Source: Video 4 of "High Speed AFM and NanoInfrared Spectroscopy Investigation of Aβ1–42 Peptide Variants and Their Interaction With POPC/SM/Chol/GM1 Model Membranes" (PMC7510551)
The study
The authors compare three Alzheimer-related Aβ1–42 peptides (wild type, L34T and the oligomer oG37C) by shape, secondary structure and behaviour on artificial lipid membranes. There are no cells.

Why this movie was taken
It is the L34T test. A supported POPC/sphingomyelin/cholesterol/GM1 membrane on mica is imaged in buffer by high-speed AFM (tapping mode, room temperature), and freshly thawed L34T is injected into the fluid cell during scanning (final about 1.5 µM). A second injection is made at 1750 s. Single panel; colour shows height, not a fluorescent marker, so brighter should be higher. The authors aimed for areas at the membrane/mica border; the taller side should be membrane and the dark side mica. The scanned area shifts slightly and the operator can zoom during the run. The printed clock runs from 0 to 3044 s; scale bar 120 nm in the first frame. Whether 0 s is exactly the first injection is not stated.

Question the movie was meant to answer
What, if anything, happens to the membrane and the bare mica after L34T is added, where, and when?

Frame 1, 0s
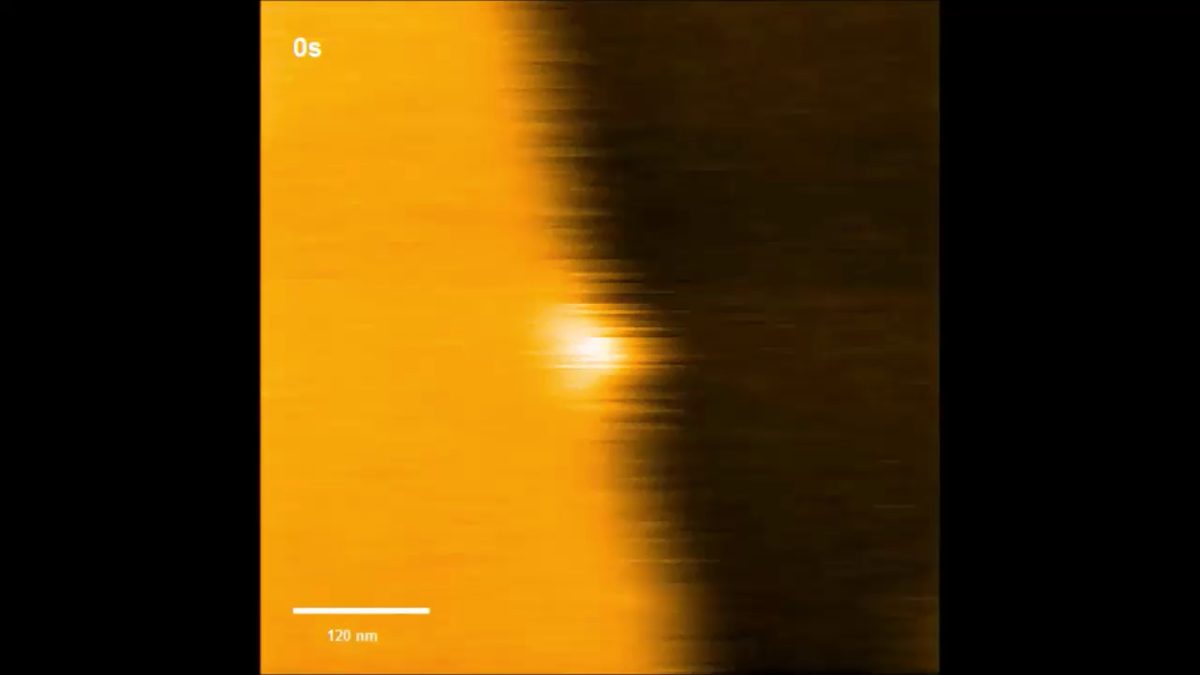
The system is a patch of artificial neuronal-type membrane meeting bare mica. POPC supplies the fluid bilayer, sphingomyelin and cholesterol pack more tightly and can form ordered domains, and the ganglioside GM1 exposes sugar headgroups that are known from other work to bind Aβ. Lipids diffuse within the sheet, while its open border exposes less well-packed lipids that are probably easier for a peptide to enter. L34T could adsorb on the membrane, insert, open holes, strip lipid away or assemble into aggregates or fibres. Because mica is negatively charged and hydrophilic, the bare side tests whether the peptide simply sticks to any surface or needs lipid.

At clock zero the bilayer is continuous and nearly flat, without visible holes, deposits or separate raised domains, and the mica is essentially bare. The border is blurred and jagged from scan line to scan line, which may reflect mobile edge lipids or the tip failing to follow the step. One mound, roughly 70–80 nm across, stands above the membrane at this border. It could be an unfused vesicle, piled-up lipid or an early peptide aggregate; height alone cannot tell, and the injection may not coincide with zero. This is therefore the reference state, with no demonstrated peptide effect.

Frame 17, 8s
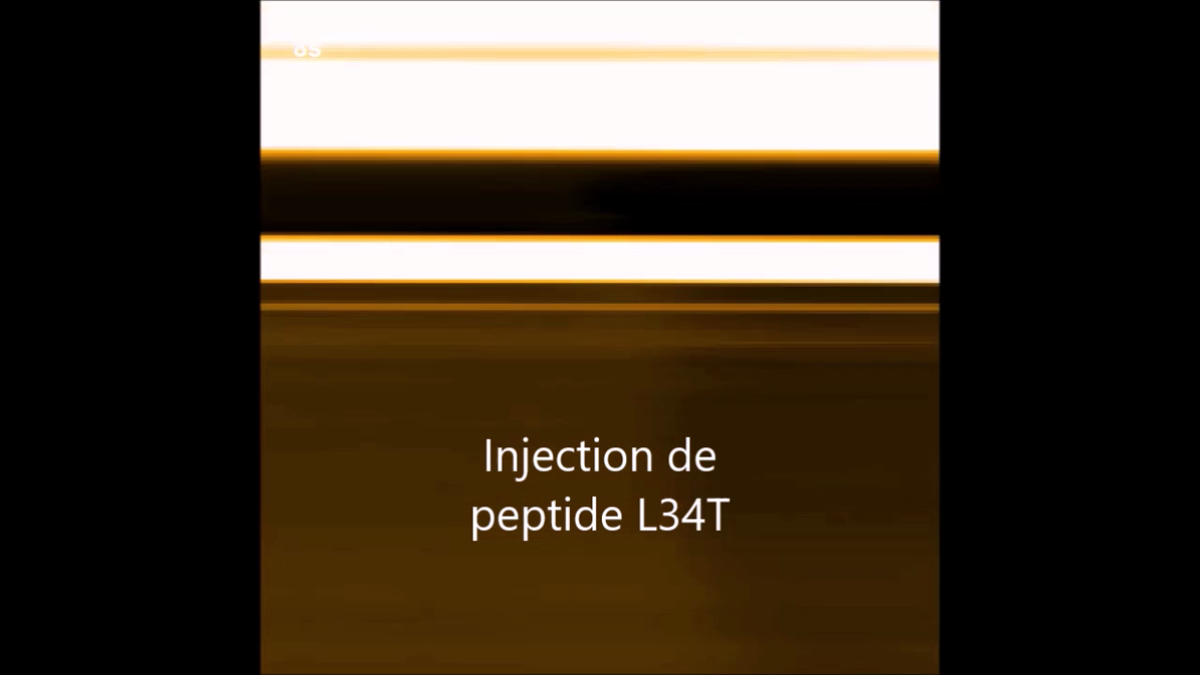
L34T is now entering the fluid above the membrane, but neither the lipid nor the mica shows a response to it. The injection caption appears by 8 s, and abrupt apparent height jumps, already starting at 2 s, cross membrane and mica together along whole scan lines. This means the tip or fluid cell is being disturbed, probably by pipetting and liquid flow, rather than lipid being lost or peptide deposited.

Between jumps, at 4 and 6 s, the bilayer keeps its border and the mound stays on it; at 8 s the border is still faintly traceable, though the mound's position is unreadable. Peptide arrival probably depends on flow for bulk mixing, then diffusion through the last thin liquid layer, so local concentration is unknown.

The caption resolves the earlier timing doubt: the mound at 0 s predates the marked injection, making an unfused vesicle or piled-up lipid more likely than an L34T aggregate.

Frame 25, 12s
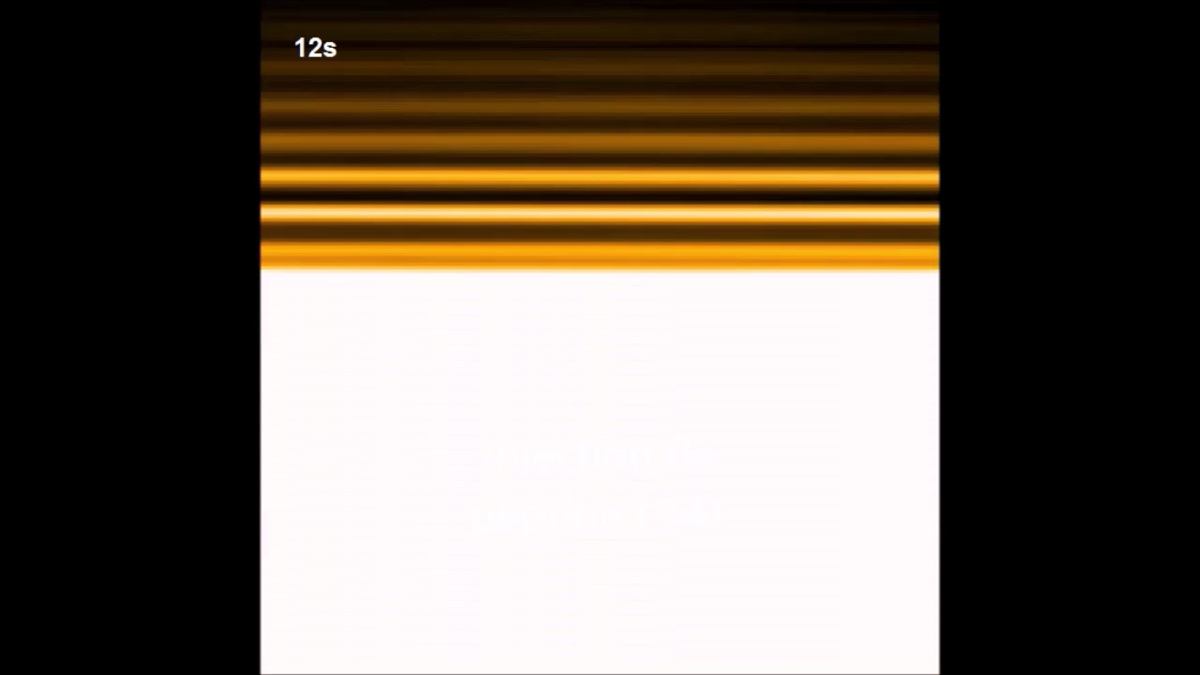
The membrane and mica cannot be assessed at 12 s, so this interval shows no L34T effect, but it cannot exclude one either. Between 8 and 12 s the membrane/mica border is still faintly readable in one band of scan lines, so at least that stretch of bilayer edge was still present. By 12 s no border or mound can be recognised.

The apparent height swings in regular bands and then saturates, equally across the whole width where membrane and mica should lie side by side. A peptide coat or lipid loss should respect that boundary and would not alternate from line to line, so a rocking fluid surface or disturbed cantilever is the likelier cause.

The same stirring probably carries L34T toward the surface. A peptide this small would need roughly tens of seconds to diffuse even 100 µm, so binding may not yet have begun over this patch. The first fair comparison with 0 s must wait until the border returns.

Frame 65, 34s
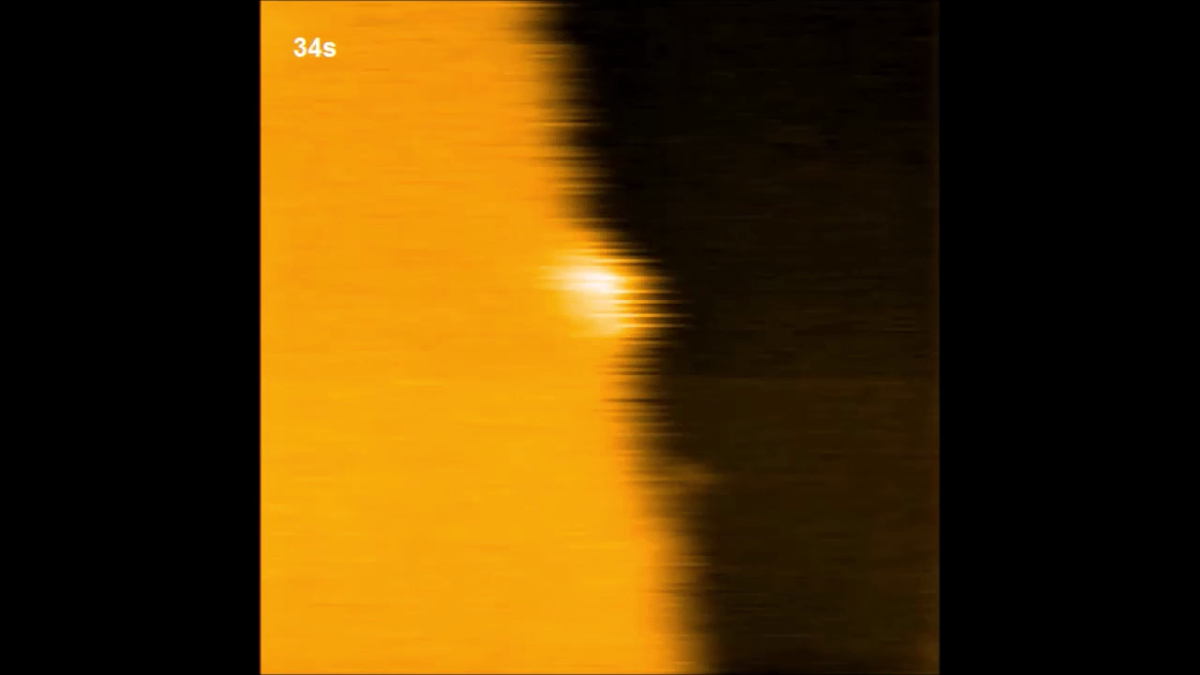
The bilayer has come through the injection intact, and L34T has not yet opened or stripped it. By 14 s the membrane, its border and the mound are all recognisable again, which supports reading the blanked scans as mechanical disturbance. Through 34 s the lipid stays flat and without holes, the mound persists, and most of the mica stays clear. The border sharpens between 19 and 34 s, probably because the tip tracks the step better as the liquid calms, not because the lipids have become ordered.

Peptide may already be binding unseen, since single molecules lying in the headgroups or moving quickly would escape this height map. At 34 s, a small, low projection appears on the mica side of the border, beyond the mound. It could be a first peptide deposit at the loosely packed edge, a tongue of lipid or a passing particle. It was absent at 29 s, so it must persist or grow to count as a response.

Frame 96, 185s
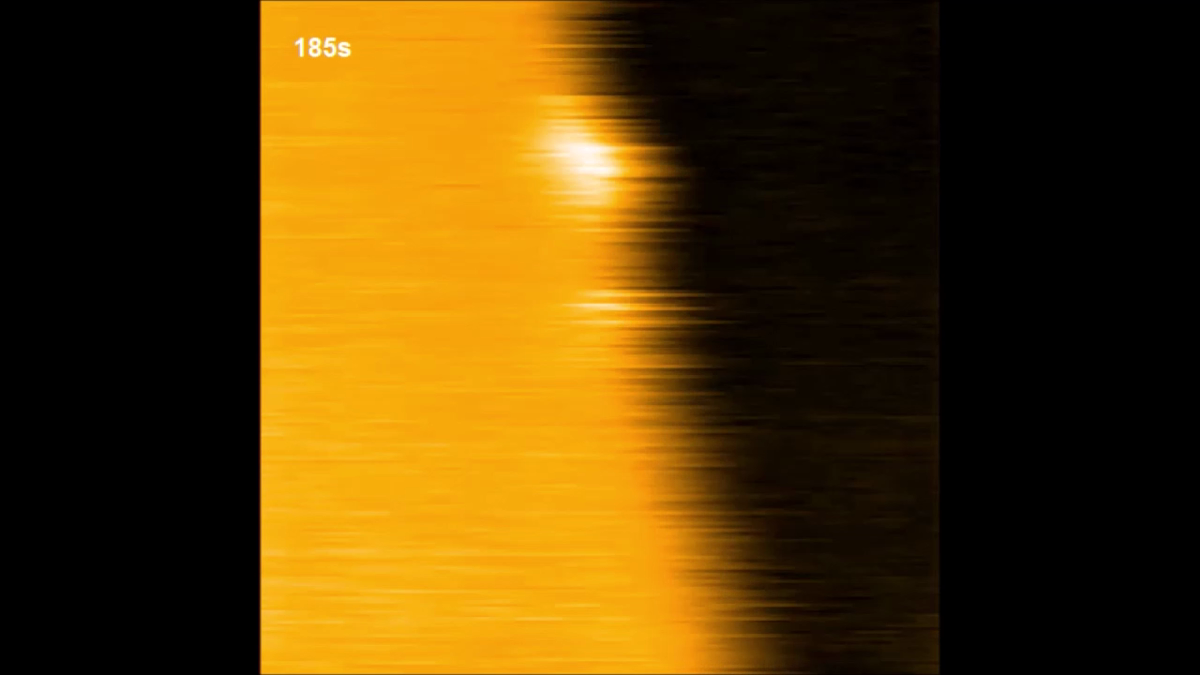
The lipid edge gains a new structure: by 147 s a second elevation stands on the border about 200 nm from the old mound, where the rim was smooth up to 134 s. The mound, a small bend in the border and a spot on the mica are all still in view around it, so a shifted scan does not explain it. Three minutes is enough for L34T to diffuse a couple of hundred micrometres, so peptide clustering on loosely packed rim lipids is possible. Lipid shed from the mound, or a drifting vesicle docking there, would look the same. It is still present at 160, 173 and 185 s, when it is cut down to a few scan lines by tip tracking.

Elsewhere the bilayer stays continuous and flat, with no holes. The low projection of 34 s was gone by 36 s, so it was probably a passing particle or brief edge fluctuation. On the mica, one low spot holds its place from 83 to 147 s and is therefore attached, while others show for one scan only. The view then shifts, so its absence at 185 s does not mean detachment.

The border blurs at 42 s, sharpens from 57 to 147 s, then blurs again, so my calming-liquid explanation was too simple; varying tip tracking is likelier.

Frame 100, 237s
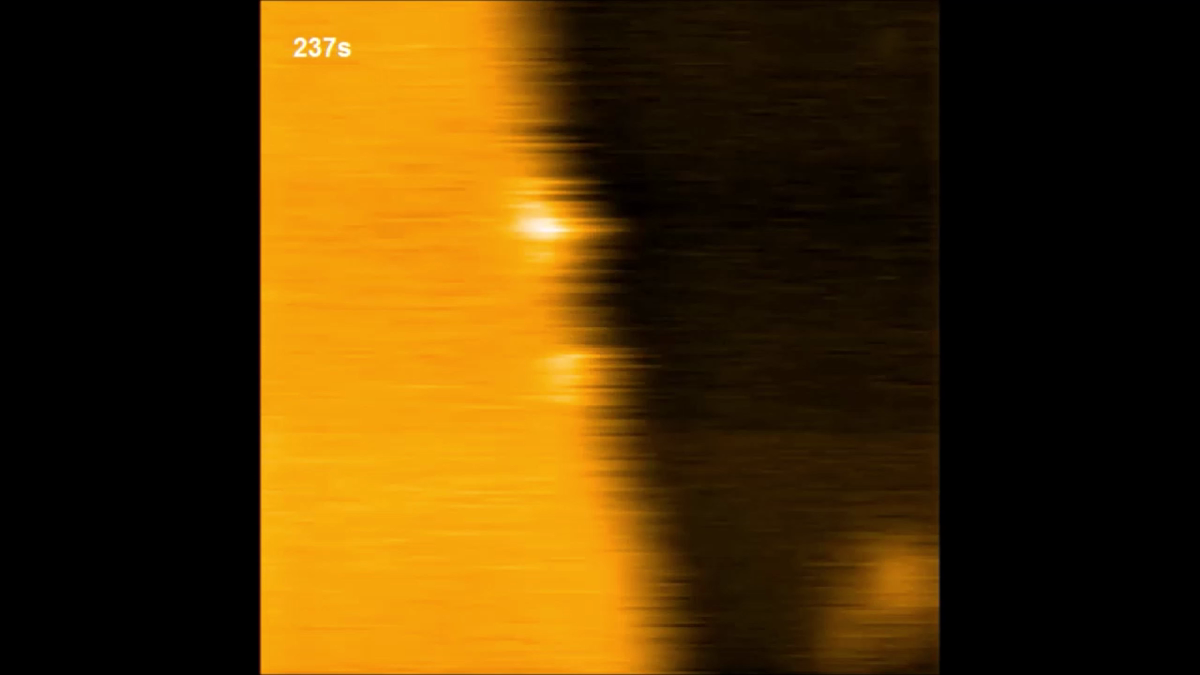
The bilayer still holds together, and L34T deposition is worth considering at two places. At the lipid edge, the second elevation that appeared at 147 s persists through every scan to 237 s, so it is a lasting structure. It could be peptide collecting where lipids are loosely packed, or lipid shed from the neighbouring mound, which looks smaller at 237 s. Their spacing changes unevenly, so distortion along the slow scan direction is likelier than both sliding.

On the mica, a broad, soft deposit, lower than the membrane, is faint at 198 and 211 s and largely visible by 237 s. It could be an aggregate or stray lipid. However, it enters from the margin as the scanned area shifts, and the scale bar reads 156 nm at 224 s, so growth or arrival is not shown.

The raised signal at 224 s covers mica as well as lipid and reverses, indicating a scanning offset rather than membrane thickening. The flat lipid still shows no holes.

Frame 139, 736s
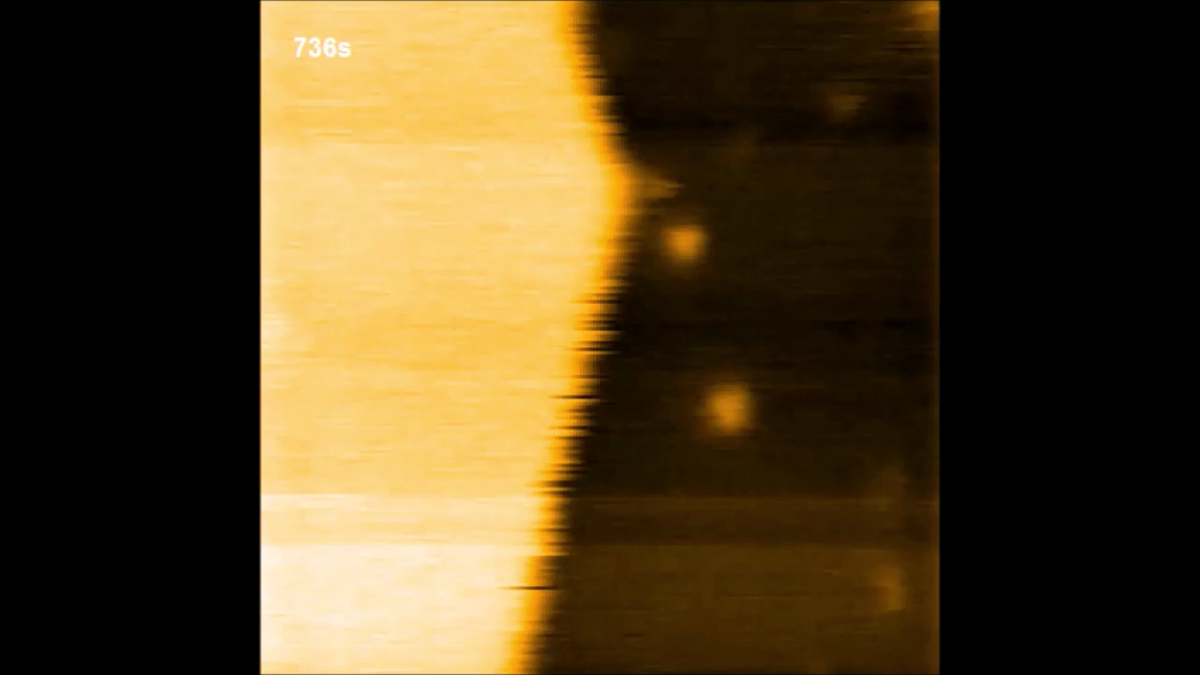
Particles now visit the flat lipid itself, the first plausible sign of L34T or lipid debris on the membrane. One small raised spot stands on the bilayer at 711 s; at 724 s two stand at other places, and at 736 s one lies at the margin of the view. Each is gone from its place within one 13 s scan and leaves no hole, as loosely held or mobile clusters would. None was clear on the flat lipid earlier in this interval.

On the mica, two rounded particles about half as high as the membrane come into view at 378 s, when the scan jumps, so their arrival was not witnessed. They keep the same relative spacing of about 150 nm to 736 s, allowing for a 1.3-fold zoom at 570 s, and so adhere firmly. They could be peptide oligomers or lipid shed from the border. Fainter spots come and go beside them.

The lipid edge appears to back away from the lower particle, from about 100 nm at 378-467 s to 133 nm, and the upper particle, first touching the lipid, ends separated. Over the same scans the border's blurred width falls from about 70 to 25 nm, so sharper tip tracking probably explains most of this rather than lipid loss. The border mounds drift out of view, and the broad deposit is left at the margin, so neither has disassembled. The little tongue at 736 s is too new to count.

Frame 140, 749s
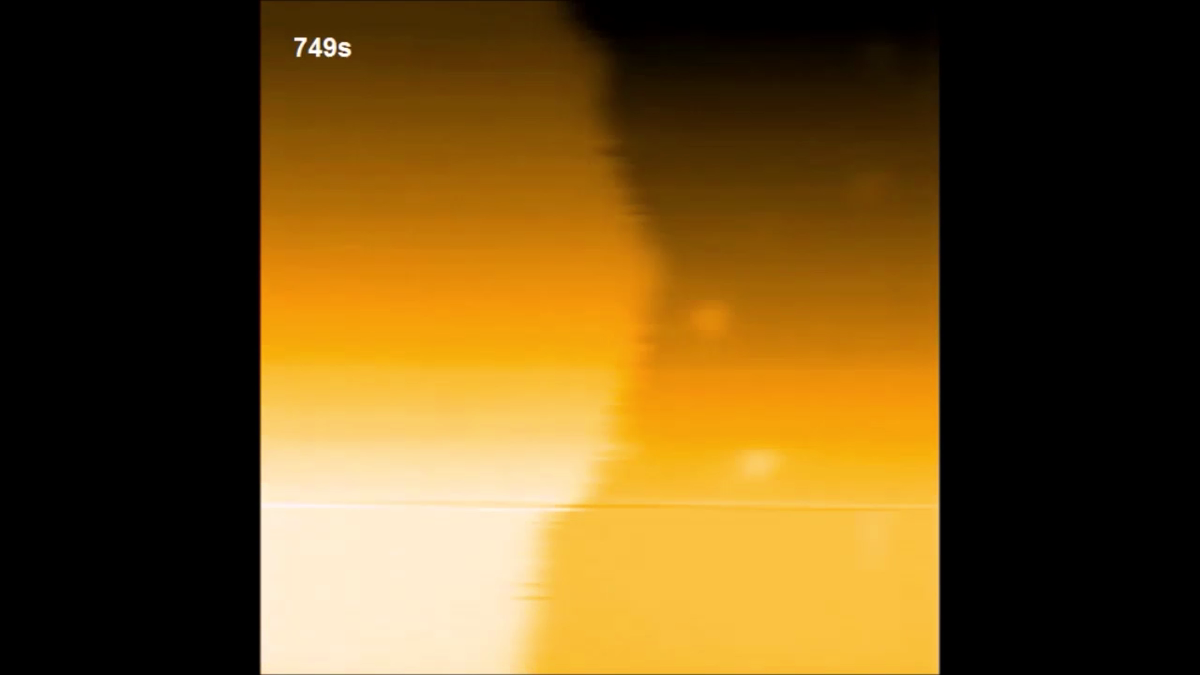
The membrane and its attached particles come through these 13 s without a clear L34T response. Apparent height climbs along the slow scan direction on lipid and mica together, so this is vertical drift or an operator adjustment. A peptide coat would be unlikely to raise both surfaces equally and keep the step between them.

The two compact particles stay on the mica, and their changed separation along the slow axis fits scan distortion better than sliding. Beside each of them, the lipid edge lies about as far away as at 736 s. The slow retreat suggested earlier therefore does not visibly continue, though 13 s is too short to rule it out.

Lower down, the border steps abruptly back at one disturbed scan line. A faint mica deposit below it appears similarly displaced, so a lateral scan jump is likelier than sudden lipid loss. The little tongue is no longer distinct, but the contrast is too poor to say whether it retracted.

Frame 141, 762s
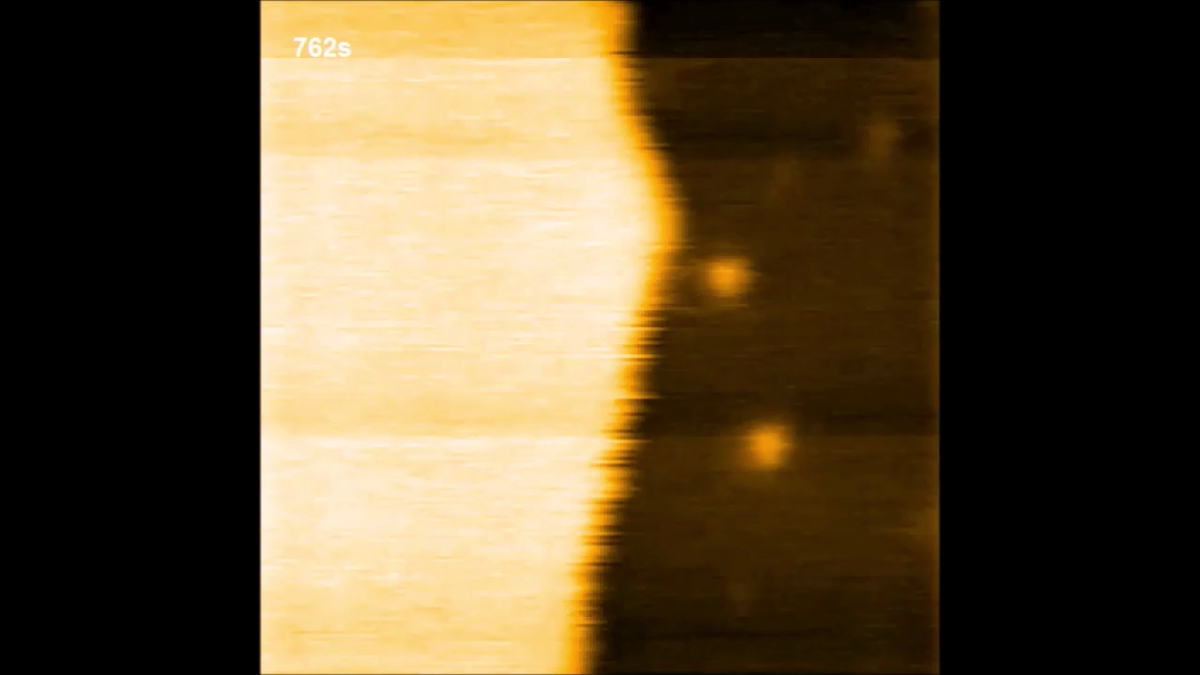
The bilayer is still intact, and L34T has not visibly eroded its border over these 13 s. With the height offset gone, the lipid is again a continuous sheet without holes, and its lower border runs on smoothly where it stepped back at 749 s. The faint mica deposit there has shifted back relative to the lower particle by about as much as the border. This supports a lateral scan jump rather than lipid lost and then regained.

Both compact particles stay attached to the mica, and the lipid edge beside each is no farther away than before, so the suspected slow retreat gains no support. The particles stand out more because contrast has recovered, not because they have visibly grown.

Fainter patches also lie on the mica. At least one, near the upper particle, was already there at 749 s; the others may have been hidden, so new peptide deposition is not shown. The jagged lower edge could be mobile rim lipids or unstable tip tracking.

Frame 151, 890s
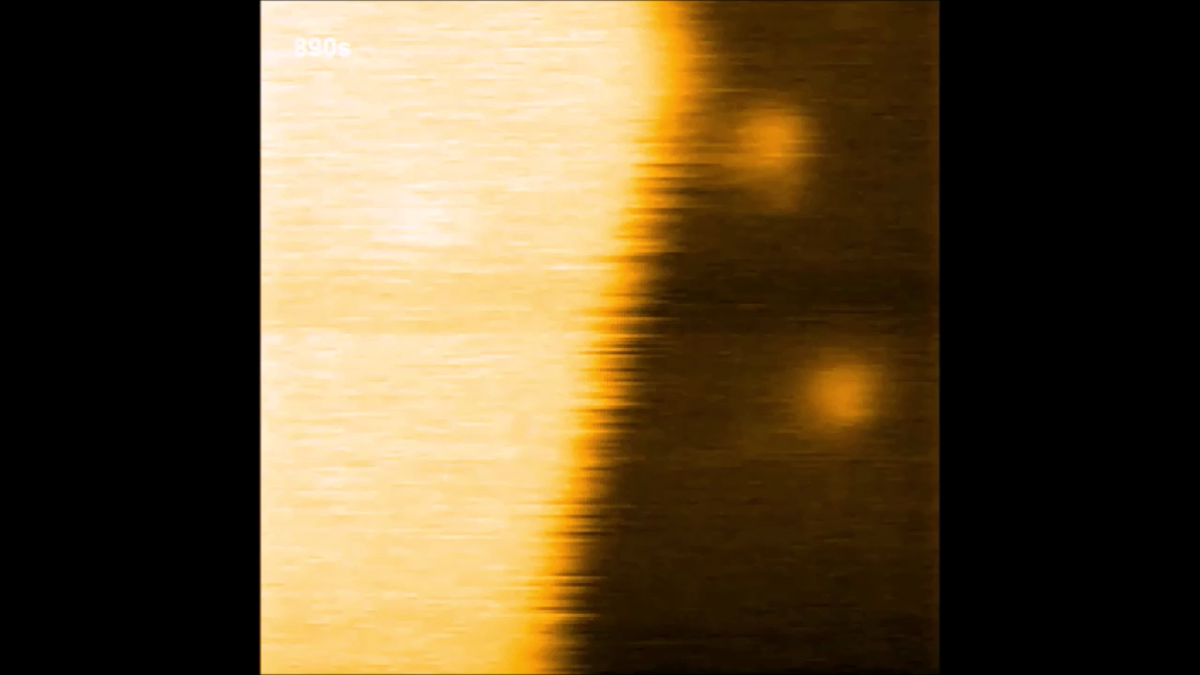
Small particles again visit the lipid, as they did at 711 to 736 s, and the bilayer stays free of holes. A raised spot appears low on the flat lipid at 839 s, one elsewhere at 852 s, others at 865 s, and a broad faint one at 890 s; between 762 and 826 s none is clear. Their changing positions suggest loosely bound, mobile or briefly adsorbing particles. They could be peptide clusters, perhaps held by GM1, or lipid debris; none stays in place.

Low particles also come and go just outside the border at 788, 800, 852 and 865 s, either visiting the exposed rim or moving along it. By contrast, the two compact particles stay attached to the mica, as does a fainter deposit until the view changes.

The larger particles at 890 s reflect a zoom of about 1.5-fold, already present at 877 s, when part of the scan is lost to line jumps. Scaled for this, the border lies within a few nanometres of its earlier distance from them, so slow retreat is not continuing. The upper particle's new lobe could be a second particle docking, but must persist.

